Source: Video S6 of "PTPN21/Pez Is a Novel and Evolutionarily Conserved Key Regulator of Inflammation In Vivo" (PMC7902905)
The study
The authors use a laser to wound the epithelium of living Drosophila embryos and film macrophages, the fly's immune cells, to study the signalling that links tissue damage to macrophage behaviour. Draper is a receptor already known from earlier work to be needed in macrophages for their response to wounds.

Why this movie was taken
To look at where Draper is located inside macrophages in the living animal after a wound. Stage 15 embryo; macrophages express Draper tagged with the green fluorescent protein eGFP (UAS-Draper-eGFP). Single panel, shown in greyscale; brighter means more tagged Draper. There is no separate marker for the cell outline or the wound. Spinning disc confocal imaging, starting in the immediate aftermath of laser ablation. An asterisk in the first frame marks the wound site. One frame every 10 s; the printed clock (minutes:seconds) runs from 00:00 to 06:40. Scale bar 20 µm.

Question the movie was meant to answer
Does the distribution of Draper within macrophages change after a wound, and if so when, where in the cell and how?

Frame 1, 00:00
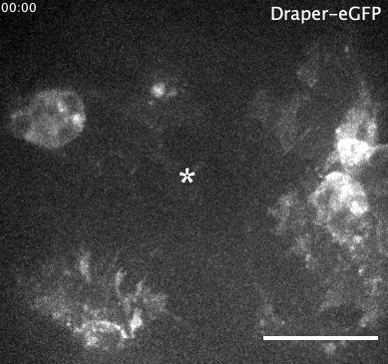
Macrophages (hemocytes) of the stage 15 embryo patrol the thin, fluid-filled space beneath the epithelium, crawling on broad lamellipodia and clearing apoptotic cells. Draper, a CED-1-family transmembrane receptor, serves that clearance, but in macrophages corpse processing appears to rely more on its cytoplasmic NPXY motif, which recruits Ced-6. Recruitment to wounds instead needs its ITAM: in the earlier work's model, hydrogen peroxide from damaged epithelium activates Src42A, which phosphorylates the ITAM and brings in the kinase Shark (PMC4503800). The experiment asks whether the receptor itself is redistributed once damage is sensed.

Just after ablation, several macrophages surround the wound, but none clearly occupies it. Draper is already unevenly distributed within them. A pair of touching cells carries intense signal in the bodies, with bright patches and rims around dark compartments that are probably phagosomes holding engulfed corpses. A rounded macrophage on the opposite side of the wound has a few bright puncta, perhaps endosomes or other vesicles. A third, spread cell shows Draper in streaks fanning through its lamella toward the wound, probably membrane folds or ridges, and in an arc near its body. No common enrichment facing the wound is evident, so this is close to a baseline, although thicker cell regions also look brighter and the tagged receptor is driven by a transgene.

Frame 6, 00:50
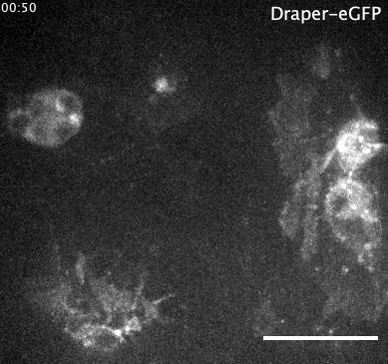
In the first 50 seconds the macrophages remodel their membranes without yet migrating to the wound, and Draper shows no consistent shift toward it. The brightest macrophage rounds up its body, while a Draper-bearing stalk on its wound-facing side, faint at first, sharpens within 10 to 30 seconds and runs into a thin, lobed lamella. Draper outlines this lamella more continuously, but the leading edge makes no net advance: small spikes appear and withdraw, and the neighbouring body shifts a few micrometres away from the wound. That suggests actin-driven protrusion and retraction with body contraction, perhaps ordinary patrolling rather than chemotaxis.

The stalk's brightness may reflect stacked membrane rather than receptor recruitment. In the spread cell below the wound, the streaks rearrange and a thin spike emerges, while the arc near its body persists. The rounded macrophage keeps its puncta and dark, probably phagosomal, compartments, so any wound signal has not visibly repositioned Draper there.

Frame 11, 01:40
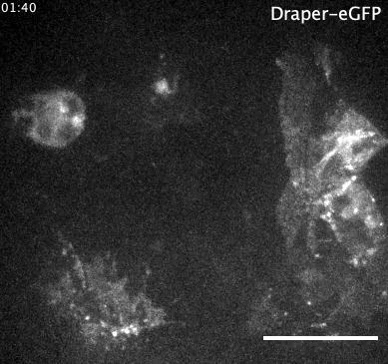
Draper is becoming more punctate in two macrophages, the first change that outlasts ordinary flicker. In the lower of the paired cells, the fairly smooth rim around the body begins to break up on its wound-facing side at about 01:00 to 01:10. By 01:20 to 01:40 it is a chain of bright spots and short streaks at the lamella base and along the border with its neighbour. In the spread cell, the arc and membrane streaks give way to discrete spots, brightest near the body and fainter in the lamella. The authors' arrowhead at 01:20 to 01:30 picks out one compact punctum in the outer lamella, which sits almost still from about 01:00 and has just begun to slip toward the body by 01:40.

Receptor clustering at the membrane or uptake into endosomes could produce this, perhaps downstream of damage signalling. Membrane folding, cell contact or movement through the focal plane could too. The upper cell of the pair flattens and its body dims, probably as stacked membrane spreads out. The lamella facing the wound fills in without advancing, and the rounded macrophage keeps its few puncta, so the response is neither uniform nor clearly wound-directed.

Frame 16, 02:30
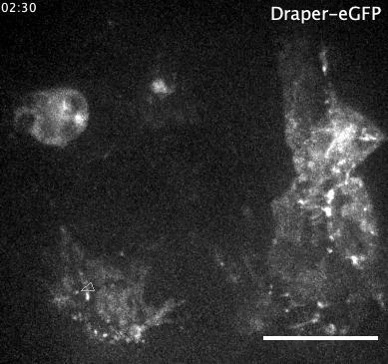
Draper now gathers into larger and longer-lasting clusters, and in the spread macrophage a cluster is already travelling inward through the lamella, which strengthens the case for real receptor redistribution. The arrowed punctum there moves about 3 µm toward the cell body between 01:40 and 02:30, near 3.7 µm/min. A brighter neighbour condenses at the inner end of a fading lamellar streak at about 01:50 and then slips the same way by about 1.5 µm. This pace matches the mean actin flow measured in freely moving hemocytes elsewhere, 3.2 µm/min (PMC4398973), so surface receptor clusters riding the retrograde flow would explain it, though slow vesicle transport would fit too. Its other spots remain mostly near the body.

In the lower paired macrophage, small spots on the wound-facing side of the body consolidate by about 01:50 to 02:10 into bright patches that persist to 02:30, while the bright border with its neighbour breaks up and fades. Cell contact alone therefore explains the clusters poorly, but local membrane folding is not excluded.

The upper paired cell spreads into the shared lamella, whose lower part widens slightly as its upper part narrows. The rounded macrophage's main puncta persist, again arguing against a uniform response.

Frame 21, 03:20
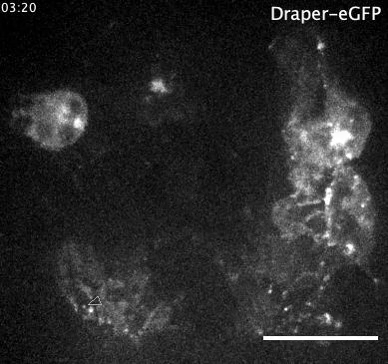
Draper clusters are now joining up and moving, not simply multiplying. Along the wound-facing side of the lower paired macrophage, separate patches spread into a chain by 02:40 to 02:50 and form a nearly continuous line by 03:20, with branches running into the lamella. Because this line lies where the body meets the shared lamella, I dismissed cell contact too firmly at 02:30; receptor gathering at a contact or a membrane fold fits as well as endosomes do.

The upper cell withdraws its pointed far tip by about 03:00 and rounds up while its streaks condense into one intense mass, perhaps receptor-rich membrane folded or internalised as the cell contracts.

In the spread macrophage, the arrowed punctum keeps moving steadily toward the cell body, nearly 3 µm in these 50 seconds, and its brighter neighbour moves with it, while many other spots fade and the cell contracts. The unchanged pace, still close to hemocyte actin flow, fits clusters carried on retrograde membrane or actin flow, although inward vesicle transport remains possible. The movement is directed at the body rather than straight away from the wound. The rounded macrophage keeps its brightest punctum, and no cell body has advanced on the wound.

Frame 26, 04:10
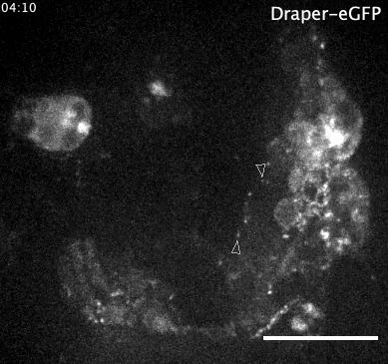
Draper now appears in clusters at a macrophage edge facing the wound, the first arrangement with a clear relation to the damage. From about 03:50, and clearly by 04:00 to 04:10, a row of separate puncta roughly 10 µm long picks out what is probably the front of a very thin lamella, several micrometres wound-ward of the brighter lobe; the authors' arrowheads bracket it. Clustering there could bring receptors together for signalling where the cell meets wound cues, but newly focused membrane or edge folding could also produce beads. A brighter beaded line assembles from 03:30 along the lower lamellar border, so clustering is not exclusive to the wound-facing edge.

The continuous line at the body–lamella junction breaks into spots, then by 04:10 into patches and small rings, suggesting membrane remodelling or uptake into vesicles. In the spread macrophage the arrowed punctum completes its journey: after about 8 µm at a steady 3.3 µm/min it joins a tight group of spots near the body by 04:00, direct evidence that lamellar Draper clusters are delivered inward. Elsewhere this cell's bright spots have thinned out, and it extends a thin process toward the paired cells' lamella. The rounded macrophage brightens as a whole but still keeps its main punctum.

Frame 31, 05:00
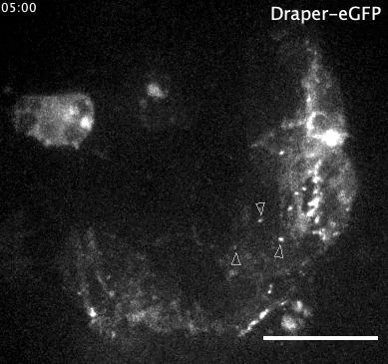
Draper clusters now leave the wound-facing front of the thin lamella and travel inward, toward the cell body. The row at the edge breaks up by about 04:30. The bracketed lower punctum covers roughly 7 to 8 µm by 05:00, near 9 µm/min, and others move several micrometres on similar paths. Because each stays compact and moves separately while a spot pair farther down the lamella barely shifts, a static edge fold or drift of the field explains them poorly. Clustered surface receptor carried by actin flow, or endocytic vesicles moved by motors, remain possible. This is well above both the mean hemocyte actin flow of 3.2 µm/min (PMC4398973) and the pace of the earlier punctum in the spread cell, perhaps favouring vesicles here, although that study also saw flow spike when touching lamellae separate.

The lower paired macrophage begins to move toward the wound: its rear edge comes in by nearly 4 µm and the body–lamella junction follows by 1 to 2 µm. The patches and rings at that junction reorganise into a dense chain, with scattered puncta on its lamellar side. The upper cell pushes a pointed process about 3 µm toward the wound while its bright core shifts by only about 1 µm. Spots in the spread macrophage merge near its body, while the rounded cell keeps its main punctum.

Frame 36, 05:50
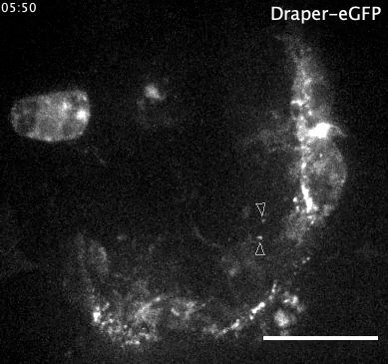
The macrophage lamella keeps carrying Draper clusters inward, and in the paired cells their arrival at the body can now be followed. The upper arrowed punctum covers about 5 µm in 30 seconds (roughly 10 µm/min) and reaches the edge of the lower paired cell's body by 05:30. The one farther out starts slowly, moves about 4.5 µm by 05:50 and speeds up at the end. Such uneven, independent speeds fit motor-driven endocytic vesicles better than a uniform actin flow, although clustered surface receptor remains possible without an endosome marker.

Satellite puncta beside the body–lamella line thin out as the line becomes more continuous and thickens at its lower end, so incoming clusters may be merging there. The lower cell keeps moving against this inward traffic: its rear edge comes another 4 µm toward the wound and the line another 1 to 1.5 µm, so the body is narrowing as well as advancing. The bright lobe of lamella dims and narrows. By 05:40 the upper cell's pointed process gives way to a dim, broader fan that reaches about as far toward the wound, probably the same protrusion spread flat.

The spread macrophage, losing its streaks, accumulates many small Draper spots on the side away from the wound, reversing its earlier loss of spots. The rounded cell loses its short spikes, keeps its main punctum and gains a second spot on its wound-facing side.

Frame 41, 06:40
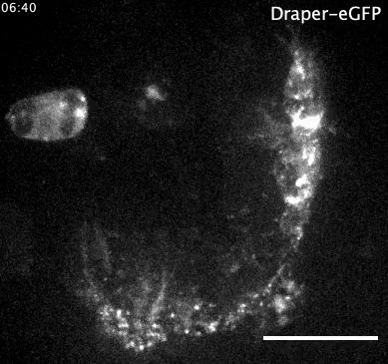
The paired macrophages continue toward the wound while flattening along it, and Draper in the lower one reorganises from a line into large internal-looking clusters. Both sides of the lower body shift roughly 3 to 4 µm into the lamella and the upper cell's bright core about 2 µm; fixed spots hold their place, so field drift does not explain it. By 06:40 the narrowed pair and the spread macrophage, linked by a thin Draper-lined strand, form an arc beside the wound, like the arcs macrophages form around control wounds at a similar time in this study.

The junction line breaks up from 06:00. By 06:10 part of it curves around a dark, probably phagosomal, compartment, and by 06:40 big patches lie in the middle and far side of the body. Cluster fusion or endosomal sorting would fit, as would a membrane fold overtaken by the advancing body.

Until 06:20 the arrowed puncta keep moving inward, the lower at about 5 µm/min and the upper at 9 to 10 µm/min once it moves. The upper one nearly meets the body, partly because the body comes to it; its fate is unseen.

The spread macrophage's spots become denser and larger away from the wound, and the beaded lower line scatters into puncta. Overall, Draper shifts from streaks to mobile clusters within minutes, but without an endosome marker or unwounded control, wound-triggered internalisation remains inference.

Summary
Macrophages carry Draper to recognise dying cells and, from earlier work, to respond to wounds, probably through damage-activated Src42A and Shark signalling (PMC4503800). At 00:00 Draper lies in body patches, rims and lamellar streaks, with no shared bias toward the wound. From about 01:00 to 01:40 it becomes punctate in the lower paired macrophage and the spread macrophage. In the spread cell an arrowed punctum then travels about 8 µm from outer lamella to body between 01:40 and 04:00, at a steady 3.3 µm/min. In the lower paired cell larger clusters form a nearly continuous line at the body–lamella junction by 03:20, which then breaks into patches and reforms. By 04:10 a row of puncta marks what is probably the wound-facing front of the thin lamella. These move inward between 04:20 and 06:20 at roughly 5 to 10 µm/min, and one reaches the body edge by 05:30. From 04:10 the lower paired cell moves toward the wound, and by 06:40 it holds large Draper patches and the pair and spread cell form an arc beside the wound. The spread cell loses bright spots until about 04:30, then fills with dense puncta away from the wound. The rounded macrophage keeps its main punctum.

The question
Partly. Draper's distribution does change after wounding: it becomes punctate from about 01:00 to 01:40, flows inward in the spread cell from 01:40, clusters at a probable wound-facing lamellar edge around 04:10, moves inward there from about 04:20, and accumulates near or within cell bodies by 06:40. The clearest evidence is the arrowed puncta at 01:30 to 04:00 and 04:10 to 06:20. The spread cell's punctum matches hemocyte actin flow (mean 3.2 µm/min, PMC4398973), so surface clusters carried by that flow explain it simply; most of the paired cell's puncta are faster and less uniform, which leans toward vesicles without proving them. The rounded cell did not clearly join in. Without a membrane or endosome marker, an unwounded control or a pre-wound frame, the movie cannot show that receptor is internalised or that the wound causes the change.

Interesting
1. The rounded macrophage, with dark compartments that are probably phagosomes, does not advance; its signal rises by about half without forming a new pattern beyond a second small spot. In the study's control wound movie, some macrophages in and beside the wound also become smooth and round and stay put, so this cell may have been injured by the laser. Corpse load is another possibility: corpse uptake primes wound responses (PMC4912690), but excess apoptotic cells impair them (PMC6516643). Low confidence, one cell. Test: compare responses with corpse number and distance from the ablation, using phagosome, Draper and viability markers.

2. In the spread macrophage, bright puncta fall to a minimum near 04:30 and then build up several-fold on the side away from the wound by 06:40. Receptor may be delivered there by inward flow and collected for recycling or degradation. The accumulation is clear; its meaning is uncertain, because the body may simply move through the focal plane and its nucleus and endosomes lie there. Test: label Rab5, Rab7, Rab11 and Lamp1, and photoconvert lamellar Draper to trace it.

3. A beaded Draper line runs along the lower lamellar border (from 03:30, strong at 05:00), then scatters into puncta between the spread and paired macrophages by 06:40. It may mark a contact or retraction fibre where receptor clusters. Moderate confidence in the pattern, low in the cause. Test: label each cell's membrane and actin differently.

